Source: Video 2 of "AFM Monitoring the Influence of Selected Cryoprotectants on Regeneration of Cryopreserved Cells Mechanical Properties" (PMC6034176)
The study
The authors freeze mouse embryonic fibroblasts (CF-1 strain, passage 2) in liquid nitrogen with one of two cryoprotectants, DMSO (10%, enters cells) or polyethylene glycol 1500 (7.5%, does not enter cells). After thawing they follow cell stiffness by atomic force microscopy and the actin cytoskeleton by fluorescence.

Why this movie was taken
It is part of the confocal live imaging of thawed cells. Filamentous actin is labelled with the live dye SiR F-actin, excited at 639 nm and detected in the far red; the single channel shown in green is taken to be this label. Thawed cells were left about 40 min to attach before transfer to the microscope (37°C, 5% CO2, 40x oil objective). One frame every 3 min; the printed clock, read as hours:minutes, runs from 00:00 to 06:03. No scale bar is visible. The caption does not say which cryoprotectant was used here, so the treatment is unsure.

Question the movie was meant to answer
What happens, if anything, to the shape and actin organisation of a cell over the hours after thawing, and when?

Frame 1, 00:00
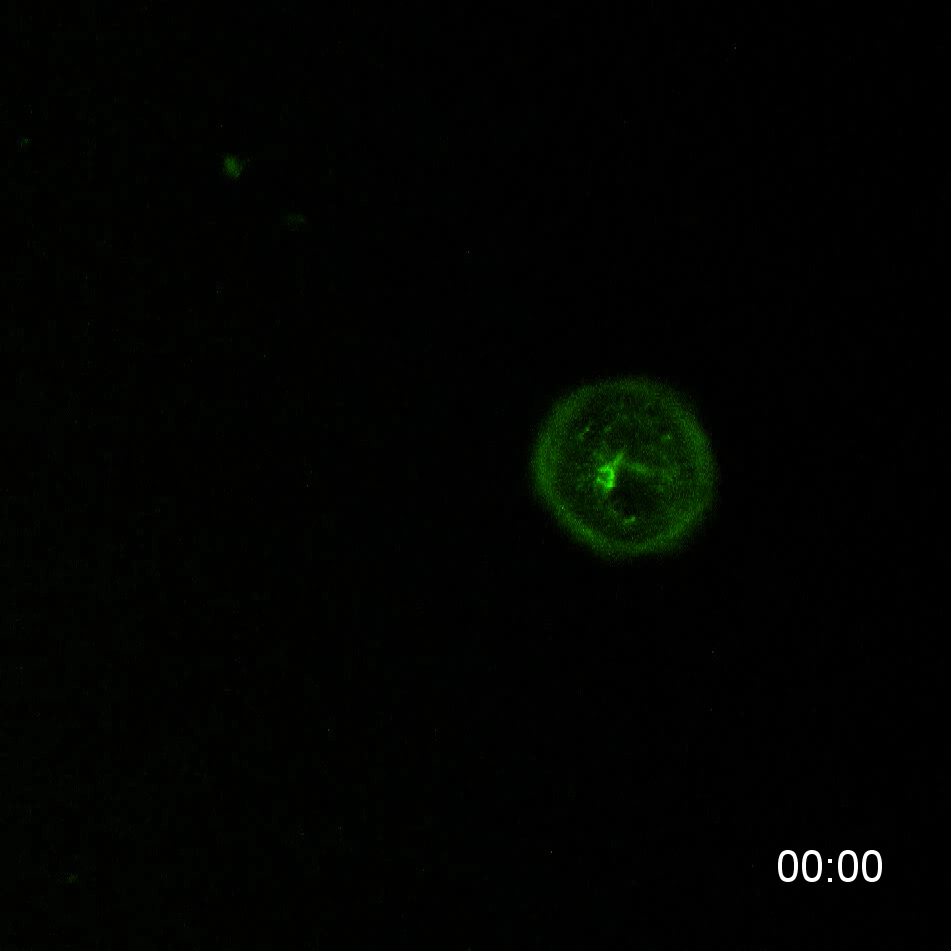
A mouse embryonic fibroblast is a crawling connective-tissue cell whose shape and stiffness depend largely on filamentous actin. A thin actin-myosin cortex under the membrane holds tension. Branched actin at the edge pushes out lamellipodia, and contractile stress fibres anchor to the substrate through integrin adhesions. In other work, freezing and thawing disturb this network through ice, osmotic shrinkage and swelling, and cold. A detached fibroblast also rounds up and must rebuild adhesions before it can spread, so the movie asks whether this cell can reassemble its actin and when.

At the start, roughly 40 min or more after plating, the cell is still round and unspread. SiR F-actin marks a continuous, fairly even cortical rim, with no lamellipodium, filopodia or stress fibres visible, so the cortex survives or has already re-formed but has no front or back. Inside, the brightest F-actin is a small ring-like cluster with short bundles radiating from it, beside a dark rounded area that may be the nucleus or a vacuole. The cluster could be actin around an internalised vesicle or an aggregate left by freezing; one optical section cannot decide. Rounding alone does not separate slow attachment from injury. The dye derives from jasplakinolide, so it may itself stabilise filaments somewhat.

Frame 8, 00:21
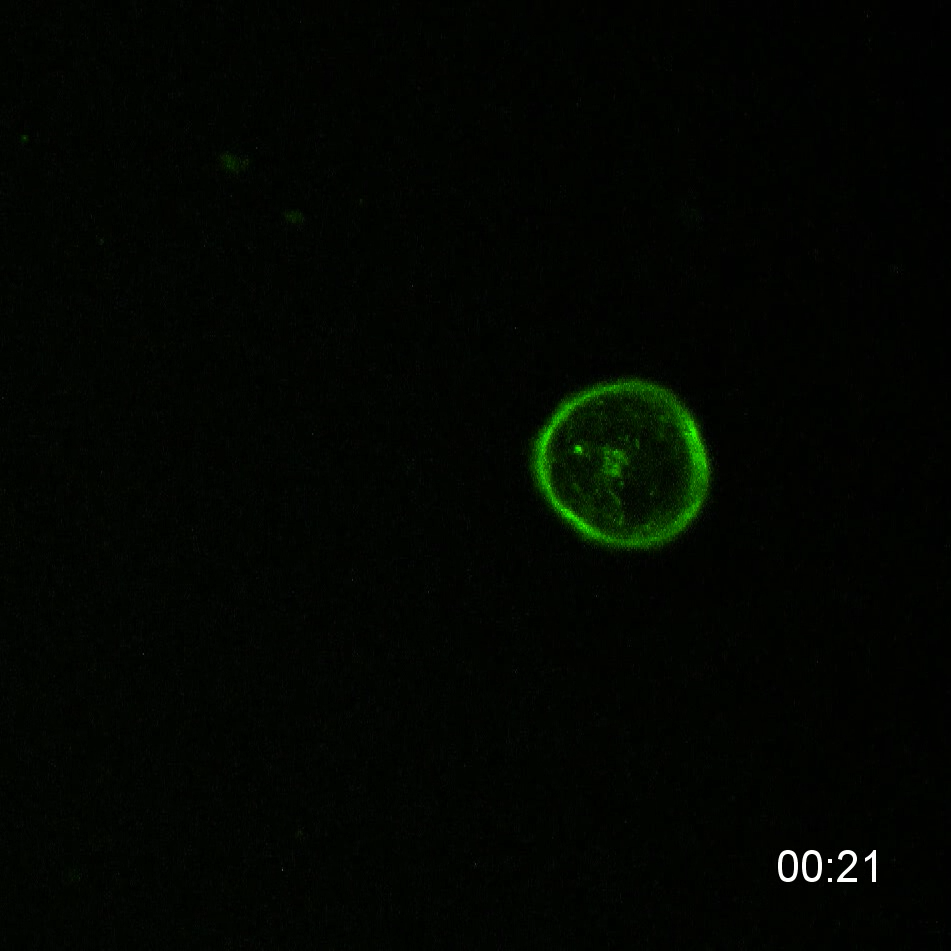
The fibroblast is concentrating F-actin in its cortex while still not spreading. Over 21 min the broad, dim rim narrows to less than half its width and its peak brightness roughly doubles, gradually and first along one side. The outer edge comes in by roughly 5% and one flank flattens, but the brightest line of the rim stays at the same radius, so the band is being compacted more than the whole cell is constricting. Total F-actin signal in the section rises only about 10%, so filaments gathering under the membrane, perhaps with myosin tension, explain this better than dye still entering. It would fit a rewarmed cell regaining a stiff shell. A small focus shift could also sharpen the rim, although one of two debris specks on the glass stays equally sharp throughout.

The internal ring changes shape from frame to frame but stays recognisable until about 00:09, then breaks into puncta and short strands that still mark the same place at 00:21, with one bright spot persisting nearer the cortex. An inert freezing aggregate is therefore less likely than dynamic actin, probably on vesicles or other membranes. No lamellipodium or stress fibre has appeared, so substrate-directed spreading has not visibly begun.

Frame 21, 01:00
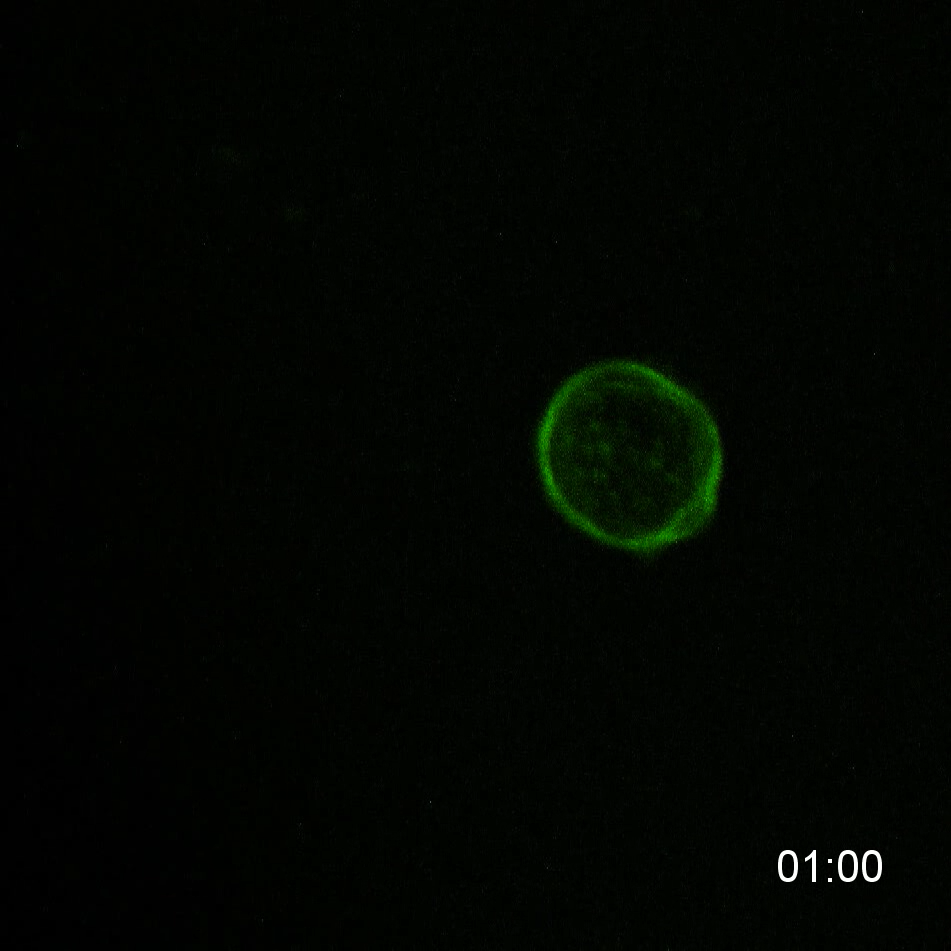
The fibroblast now makes its first visible attempt to spread, pushing a thin, actin-poor fringe out beyond its cortical ring. At 00:33 a faint F-actin veil is already present over the upper edge, along the right flank and at the lower right. By 00:36–00:39 the upper veil is widest, reaching out by about a quarter of the cell radius with a ragged, finely spiked margin, and the lower-right part forms a triangular pocket. Debris on the glass is still sharp then, so the fringe lies at or near the substrate, which fits an early lamellipodium or stubby lamella better than a bleb. The step within three minutes may include a slight drop of the section onto a fringe already there. Fibroblasts in other work begin spreading by forming lamellipodia [PMC6310885].

From 00:45 to 01:00 the veil merges into a brighter, thicker rim with a second actin band inside it, and the pocket, with one band at its base and one at its outer edge, flattens. The cell is then about 9% wider in radius and its section about 20% larger than at 00:30, reversing the earlier tightening. The central cluster fades to dim scattered puncta. Debris dims over the same minutes, so a rising section may contribute to the fading and to the double contour. Stress fibres are not evident.

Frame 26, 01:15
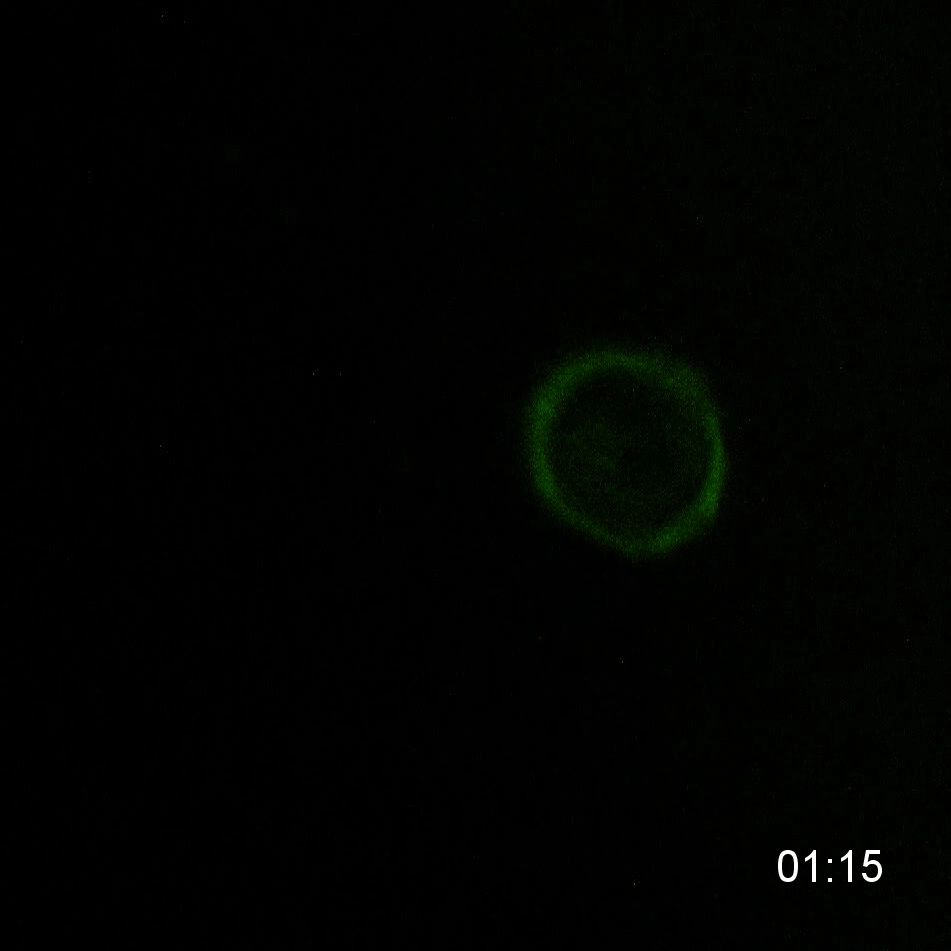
The fibroblast stays rounded and unpolarised in this section, and its cortical F-actin appears to lose definition rather than reorganise. From about 01:06 the rim dims and broadens into a diffuse band, while internal puncta, still distinct at 01:03, blur into an off-centre patch and are almost gone by 01:15. Debris on the glass fades into the background over the same minutes, so the section is most simply rising above the substrate and no longer reports what the cell's base is doing. Genuine loosening or disassembly of the cortex cannot be excluded, but the rim remains continuous, so there is no sign of collapse.

The pocket beside the cortex remains recognisable until about 01:09, then merges into a thickened stretch of rim. Having lasted more than 30 min, it fits a slow, actin-filled protrusion better than a classic bleb. A faint bump also appears on the upper-right flank at 01:03–01:06, before a hazy fringe blurs it. The outer edge is nearly 10% wider, but the brightest line of the rim moves out only about half as much, so blur accounts for part of this, and further spreading is not established here.

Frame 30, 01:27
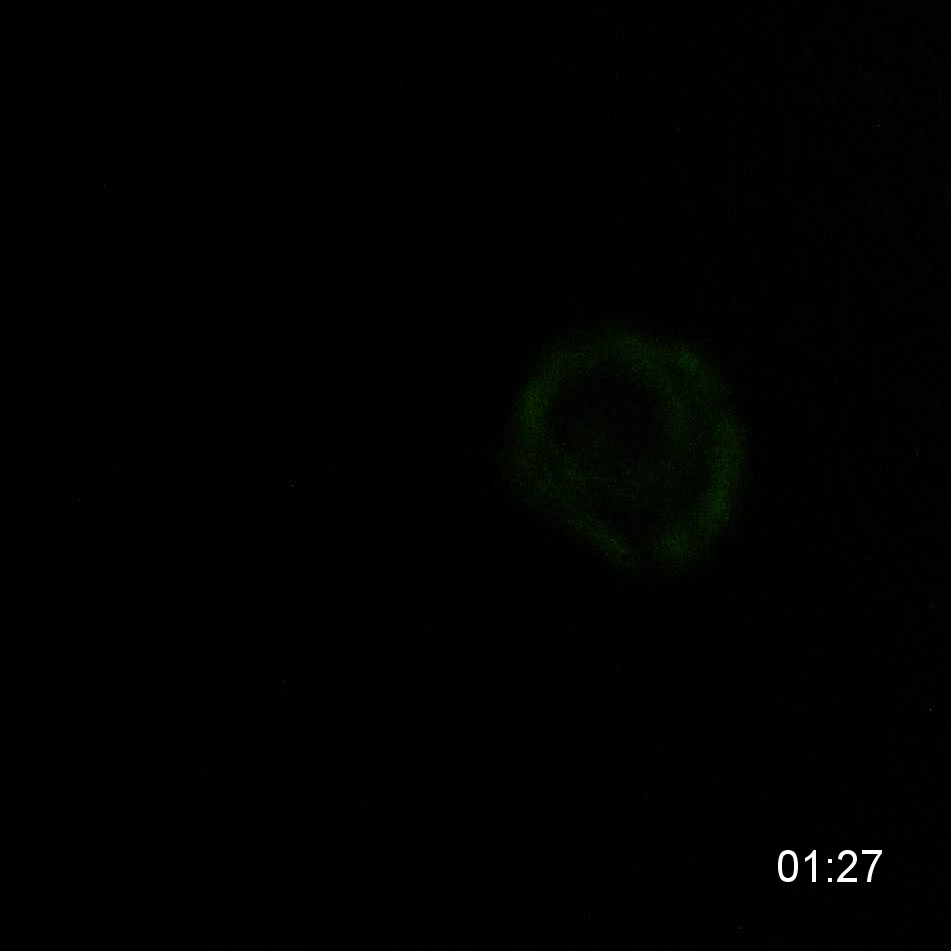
The fibroblast's smooth cortical shell is becoming uneven, and the cell is probably flattening or widening below. The F-actin rim keeps dimming and broadening, but its brightest line now also lies roughly 10% farther out than at 01:15. That makes widening likelier than blur alone, although a shift in the optical section through a round cell could still contribute, and no debris on the glass is in focus any longer.

The change is local. From 01:18 a bump grows on the upper right flank, with a faint inner arc of F-actin behind it. By 01:27 this arc borders a dark rounded area, perhaps the nucleus or a vacuole, leaving a broad, weakly labelled zone out to the edge. The opposite flank bulges by 01:24. A narrow break in the lower rim becomes clear by 01:27, beside a straight segment that stays fairly crisp. The cortex may be thinning or remodelling there, or leaving the plane. Such unevenness would fit patchy protrusion as tension relaxes, but most of the dimming is probably loss of focus. No lamellipodium or stress fibre is resolved at this level.

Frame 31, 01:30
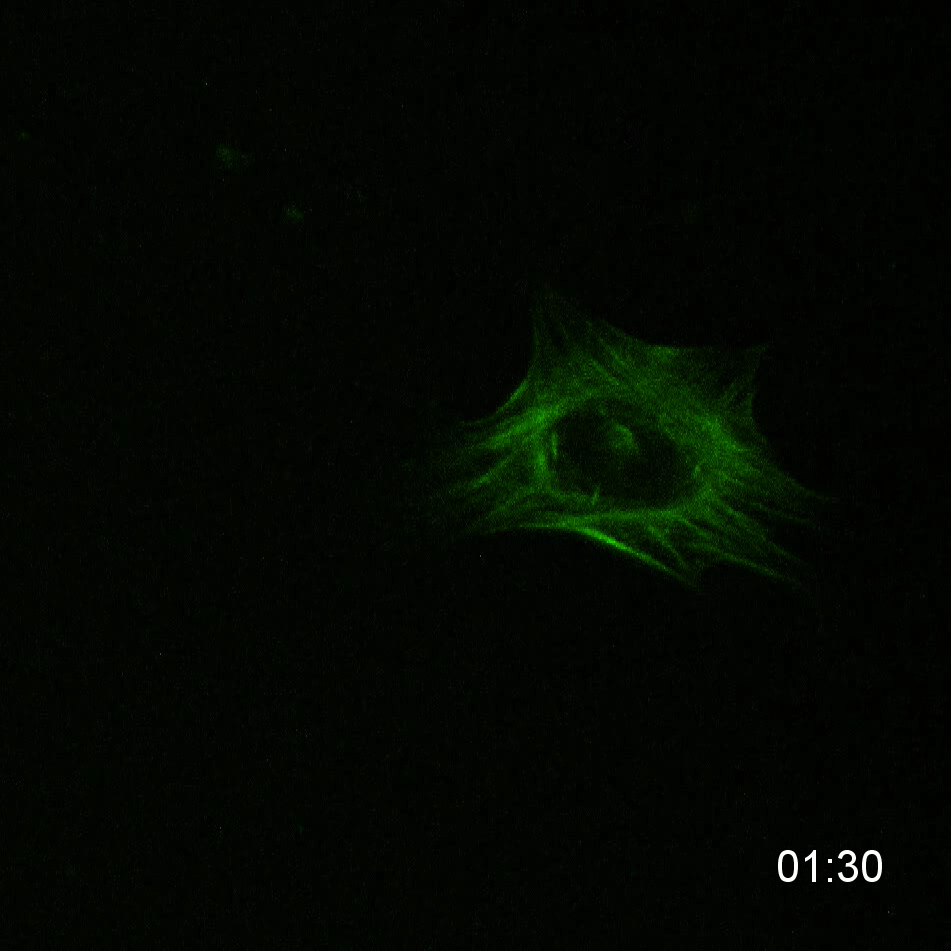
The fibroblast is now clearly attached and under tension on its substrate, but it almost certainly did not get there in three minutes. SiR F-actin resolves many stress fibres running around a dark oval, probably the nuclear region, and out to pointed corners. The concave edges between corners, one lined by a thick bundle, imply actomyosin pulling between adhesions, which are not labelled here.

The whole signal sharpens and triples in one frame, and the same two debris specks return at nearly the same positions. The section has therefore dropped back onto the basal plane of the same cell, and a change of field is excluded. Control cells in other work spread fast for 5–20 min and then slowly for 30–120 min, and stress fibres appear in a few cells by 20 min and become common by 1 h [PMC6310885]. That fits spreading that began with the fringe of about 00:33 and continued out of view while the section was above the glass. By 01:30 the footprint is about twice the area of the round outline at 00:30, with a contractile network in place, but when the first stress fibres formed cannot be read.

Short rods and a patch within the oval may be actin above or below the nucleus.

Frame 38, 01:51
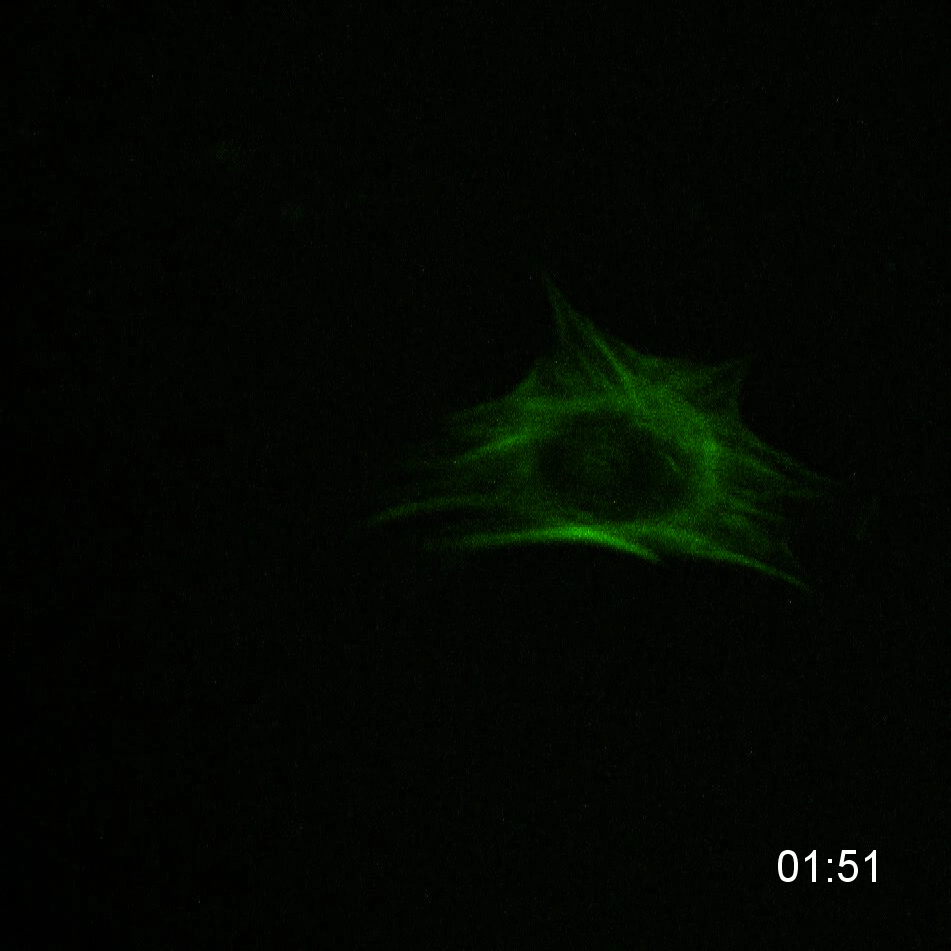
The fibroblast is actively remodelling its contractile network and its anchorage while staying spread. Between 01:30 and about 01:42 its left flank reaches farther out, and long F-actin bundles extend there. The lower edge, first stretched between pointed corners, loses one corner as its thick bundle straightens and lengthens leftward. The broad upper fan narrows to a spike around 01:45, then draws back slightly, while the upper-right corner pulls inward. Adhesions are unlabelled, but this pattern fits new ones forming on one side and others releasing or merging, with myosin gathering thin fibres into fewer, stronger bundles.

Such gradual change makes it still less likely that the cell truly spread between 01:27 and 01:30.

Within the dark oval, the central patch fades, the lower rod tilts and disappears, and one on the right persists. Some of this, and the late softening of fine fibres, is probably focus drift or bleaching. The cell has no settled front or rear yet.

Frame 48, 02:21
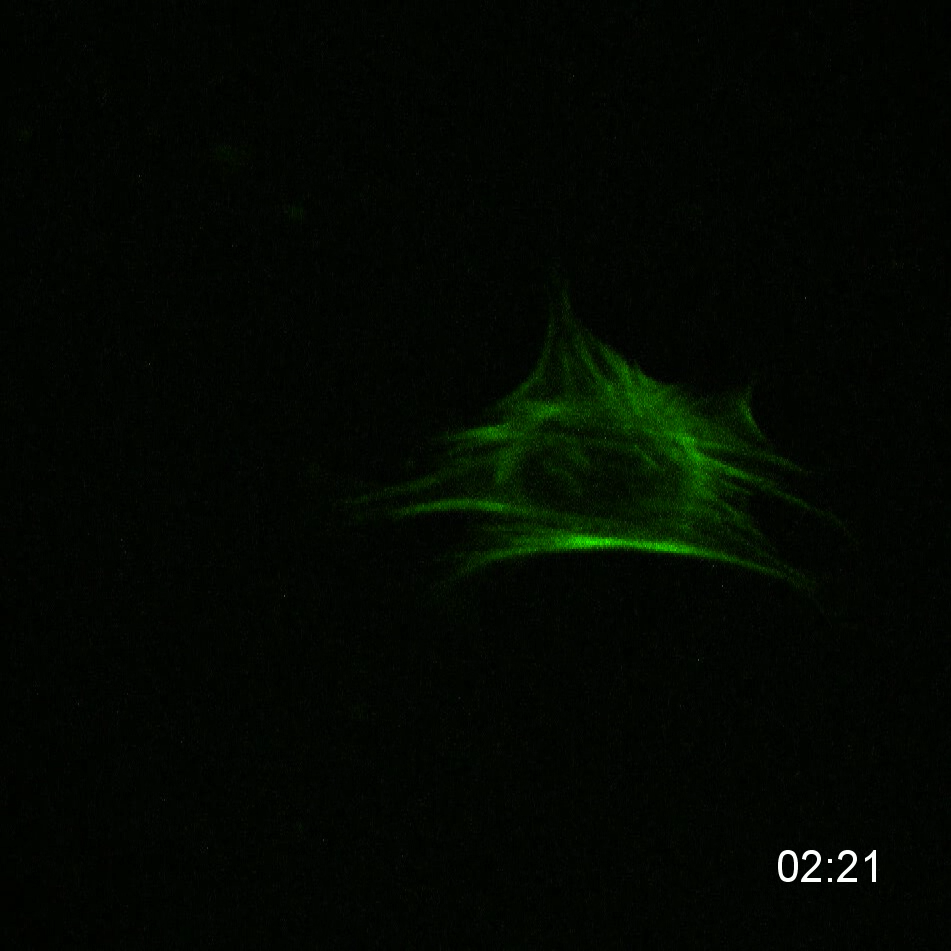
The fibroblast is joining separate contractile bundles into a longer tension cable while keeping its spread, multi-cornered shape. At 01:51 two overlapping F-actin bundles meet at a notch in the lower edge. By 02:06 they are nearly continuous, and by 02:21 one smooth, concave arc spans the two lower corners, brightest mid-span. In other adherent cells, such arcs form where myosin-driven tension pulls a free edge inward between anchored corners. The lower-left corner also reaches farther down, probably on newer adhesions, and thin bundles still extend leftward.

The upper spike seems to shorten at 01:57–02:00, but fine detail fades with it, so true retraction is uncertain. From 02:06 it is distinct again, then narrows between increasingly concave sides, while the upper-right corner thins to a bright edge.

The actin patch in the dark oval returns at 02:06 together with out-of-cell debris, so its earlier fading was probably focus drift rather than disassembly. The cell still has no clear front or rear.

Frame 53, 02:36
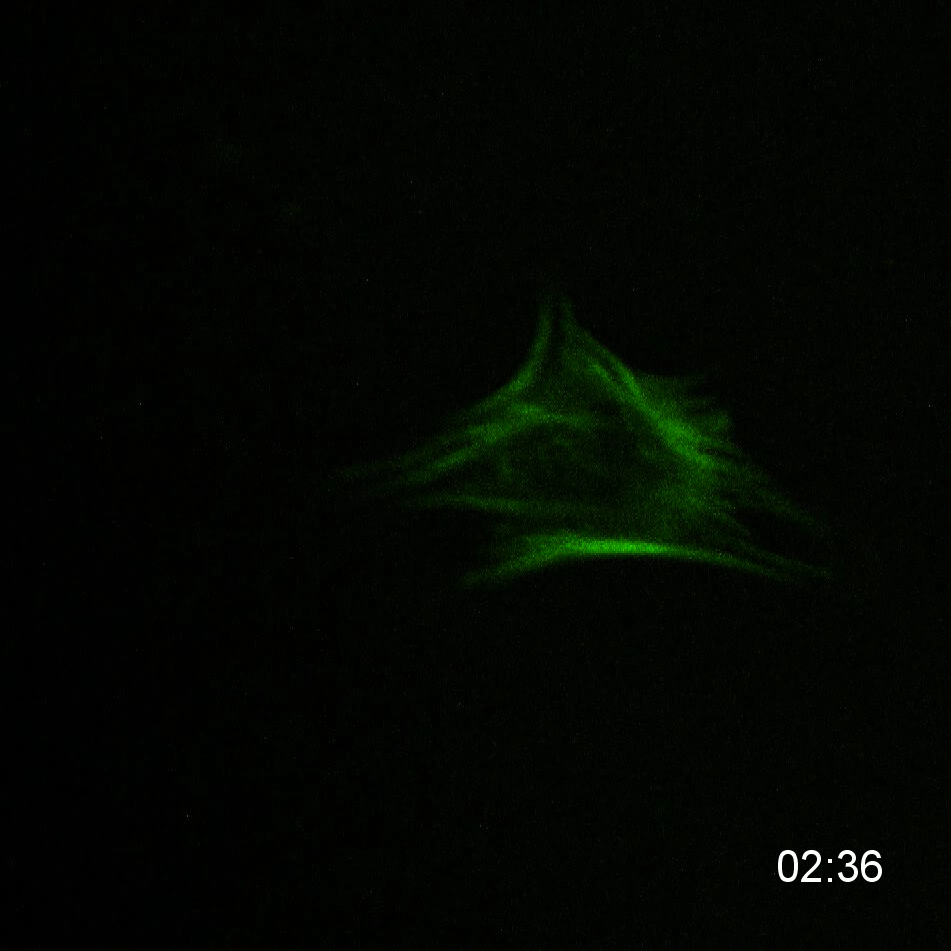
The fibroblast is concentrating its tension into a few edge bundles and appears to lose a weak corner. From 02:21 to 02:33 the loose fan of F-actin fibres on the upper-right side of the nuclear region gradually gathers into one or two thick oblique bundles, while the upper spike becomes a narrow neck bordered by two strands. Myosin probably slides and zips neighbouring fibres together, as in other fibroblasts.

The upper-right corner holds its position throughout this, then within three minutes loses its bright edge and draws inward, leaving a frayed margin with short spikes. Steady hold followed by a quick pull-back fits an adhesion giving way under tension, with the spikes perhaps retraction fibres, though adhesions are unlabelled. The lower arc stays the brightest cable, so the loss is local rather than a collapse.

Dimming of the arc's lower-left end, fine fibres and nuclear-region rods may reflect focus drift or bleaching, so disassembly there is unproven.

